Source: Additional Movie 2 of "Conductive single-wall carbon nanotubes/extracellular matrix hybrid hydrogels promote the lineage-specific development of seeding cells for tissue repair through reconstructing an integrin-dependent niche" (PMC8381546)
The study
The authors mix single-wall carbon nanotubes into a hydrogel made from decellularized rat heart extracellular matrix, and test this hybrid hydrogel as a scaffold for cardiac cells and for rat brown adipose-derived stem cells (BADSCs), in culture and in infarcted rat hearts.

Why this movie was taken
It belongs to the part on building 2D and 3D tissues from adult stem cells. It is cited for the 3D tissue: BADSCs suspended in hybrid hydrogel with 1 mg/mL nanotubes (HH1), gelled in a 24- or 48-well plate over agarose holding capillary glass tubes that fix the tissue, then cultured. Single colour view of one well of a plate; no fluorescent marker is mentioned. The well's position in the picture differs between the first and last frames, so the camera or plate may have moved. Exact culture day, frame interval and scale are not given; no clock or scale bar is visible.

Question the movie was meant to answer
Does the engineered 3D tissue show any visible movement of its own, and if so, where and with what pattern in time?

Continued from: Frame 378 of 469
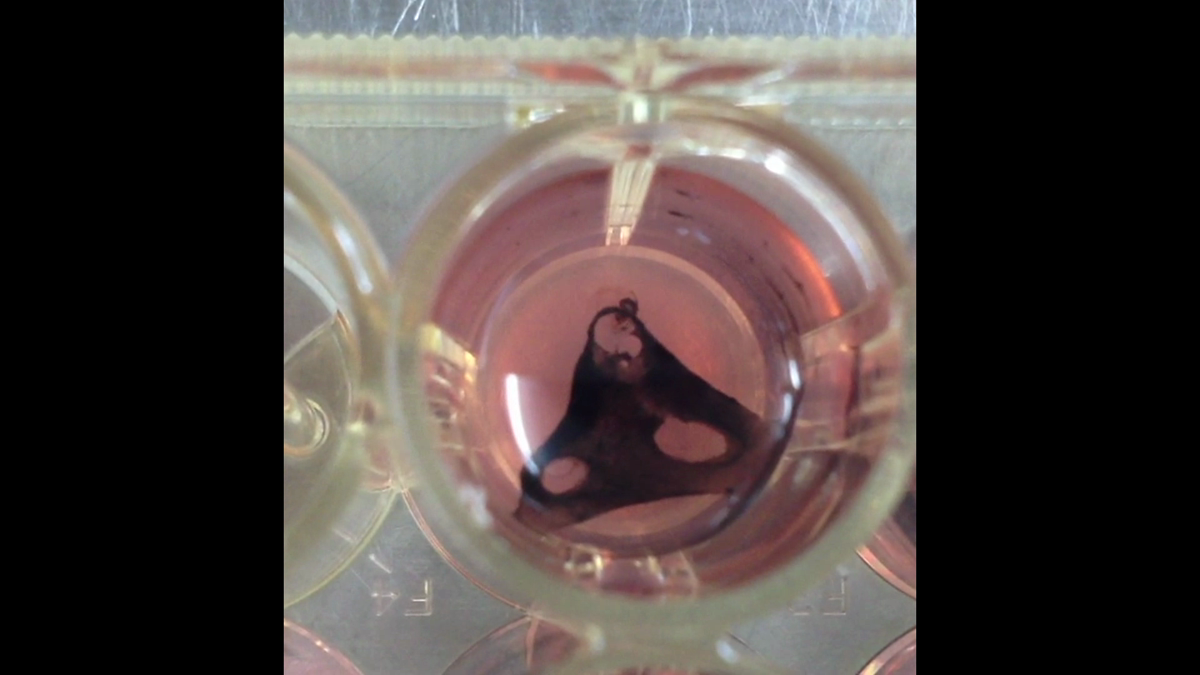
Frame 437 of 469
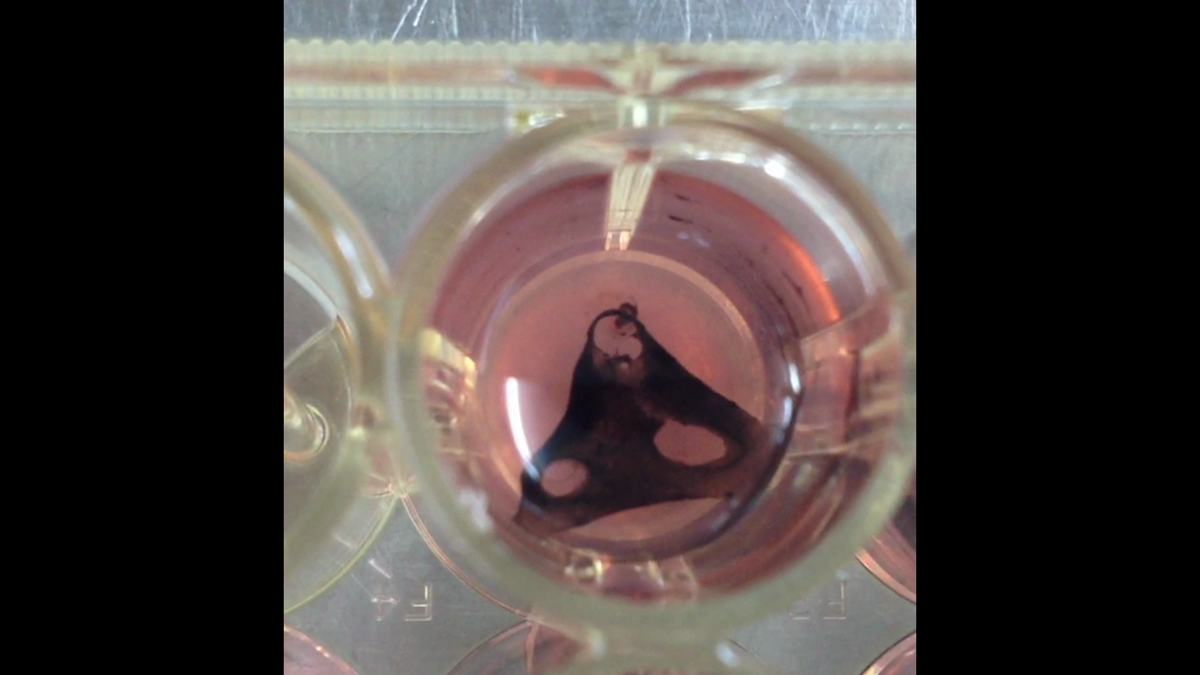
The tissue shortens six times in this interval, near frames 383, 393, 403, 412, 422 and 431, and frame 437 falls in the relaxed phase between beats, with the strand arched close to the knob and the inner tag exposed. There is no pause: at 382 the strand starts to thicken, at 383 it is folded, and by 386 it is nearly an arch again. The elastic matrix brings it back to nearly the same rest shape every time.

The interval is now more often 10 frames, averaging about 9.6, against about 9.2 early in the movie, so the rhythm has slowed by a few percent if the camera's frame interval is constant. Slight cooling or a change in the medium outside the incubator could slow a spontaneous pacemaker in this way, as could normal drift in its rate; the movie cannot say which.

The smaller opening and its corner narrow and shift in all six beats, and the larger opening follows by less, so the sheet and apex remain locked to one rhythm.

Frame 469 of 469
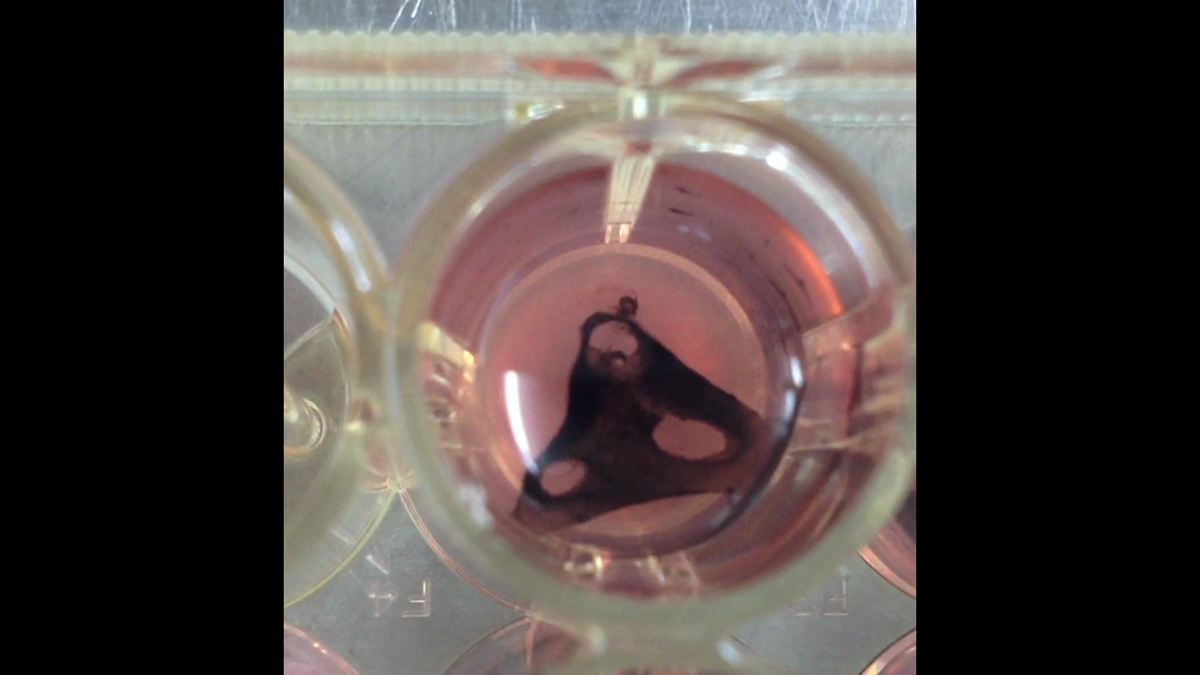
The tissue is still beating as the movie ends, with shortenings near frames 441, 450 and 460 and a last one starting at 468–469. The strand is lowered at 442, a full arch at 448 and 458, blurred and falling at 459, and folded at 469 with the knob clear. These follow the same order as every earlier beat, a drop within about two frames and then a slower return, which fits spontaneous calcium-driven twitches with elastic recoil.

At 469 the smaller lower opening has narrowed and its corner has shifted toward the lower edge, while the larger opening is only beginning to be displaced. Over the whole run the apex leads: it folds roughly one frame before the smaller-opening corner shifts and one to two frames before the larger opening is carried along. Excitation spreading from near the apex could explain this, but so could slower mechanical following by a thick, viscous sheet.

In all, 51 shortenings are visible without a missed beat. The construct therefore moves as a whole in one rhythm, most strongly at its thin apex; cell identity, true rate and electrical conduction remain untested.

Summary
The tissue is a sheet of heart matrix, carbon nanotubes and brown adipose-derived stem cells. It beats throughout the movie: 51 shortenings are visible between frames 4 and 469, one every 9 or 10 frames, with no missed beat. In each, the thin strand around the apical opening folds toward the tissue body within about two frames, the opening loses about a quarter of its height, and the strand returns to its arch over the next several frames. The rest of the sheet takes part. The smaller lower opening loses about a tenth of its area and shifts toward the lower edge by about a tenth of its length; the larger opening narrows slightly and shifts by about a twentieth of its length. The outer corner beside the larger opening barely moves and probably acts as an anchor.

Probably, cardiomyocyte-like cells depolarise spontaneously, calcium rises drive actin–myosin shortening, and elastic matrix restores the shape. In other work, these stem cells grown on heart matrix made more troponin T and connexin 43 than on collagen, and showed better spontaneous calcium transients (PMC6854924). The shape recovers after each beat, unlike slow gel compaction. The apex may move most simply because it is thin.

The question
Yes: the tissue moves on its own. The well rim does not share the rhythm, so camera motion cannot explain it; disturbed medium would hardly keep such time, and no electrode is in view. Compare frames 168 with 170, or 57 with 59; the twitch from 168 to 177 is a clear single event. The movement spans the sheet, strongest at the apex, the adjoining longer arm and the smaller-opening corner. In time it is a steady rhythm, with an interval of about 9.2 frames early and about 9.5 late, and without visible loss of strength. Beat rate in seconds, cell identity, conduction and the nanotubes' contribution remain untested.

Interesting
First, the apex folds about one frame before the smaller-opening corner shifts and one to two frames before the larger opening is carried along. Spreading excitation or slow mechanical following could explain this. Confidence in the order is moderate; in conduction, low. Calcium or voltage imaging at the corners, with and without a gap-junction blocker, or after cutting the tissue between them, would help separate these.

Second, the strand shortens in about two frames and mostly recovers within about three more, which suggests muscle-like calcium cycling with elastic recoil. Engineered tissue from rat heart cells contracts in about 67 ms and relaxes in about 92 ms (PMC4160570), which would match if this movie ran at 30 frames per second, but that is unknown. Confidence is moderate. High-speed imaging with a calcium indicator, then blebbistatin to block myosin, would test it.

Third, one interval holds for the whole sheet and lengthens by only a few percent, which suggests one dominant pacemaker. Confidence is fairly high for the steady rhythm, if the frame interval is constant, and lower for a single origin. Temperature control would test whether cooling slows it; isoproterenol or an HCN-channel blocker such as ivabradine would test whether it responds like cardiac pacemaking, and optical mapping could locate its origin.

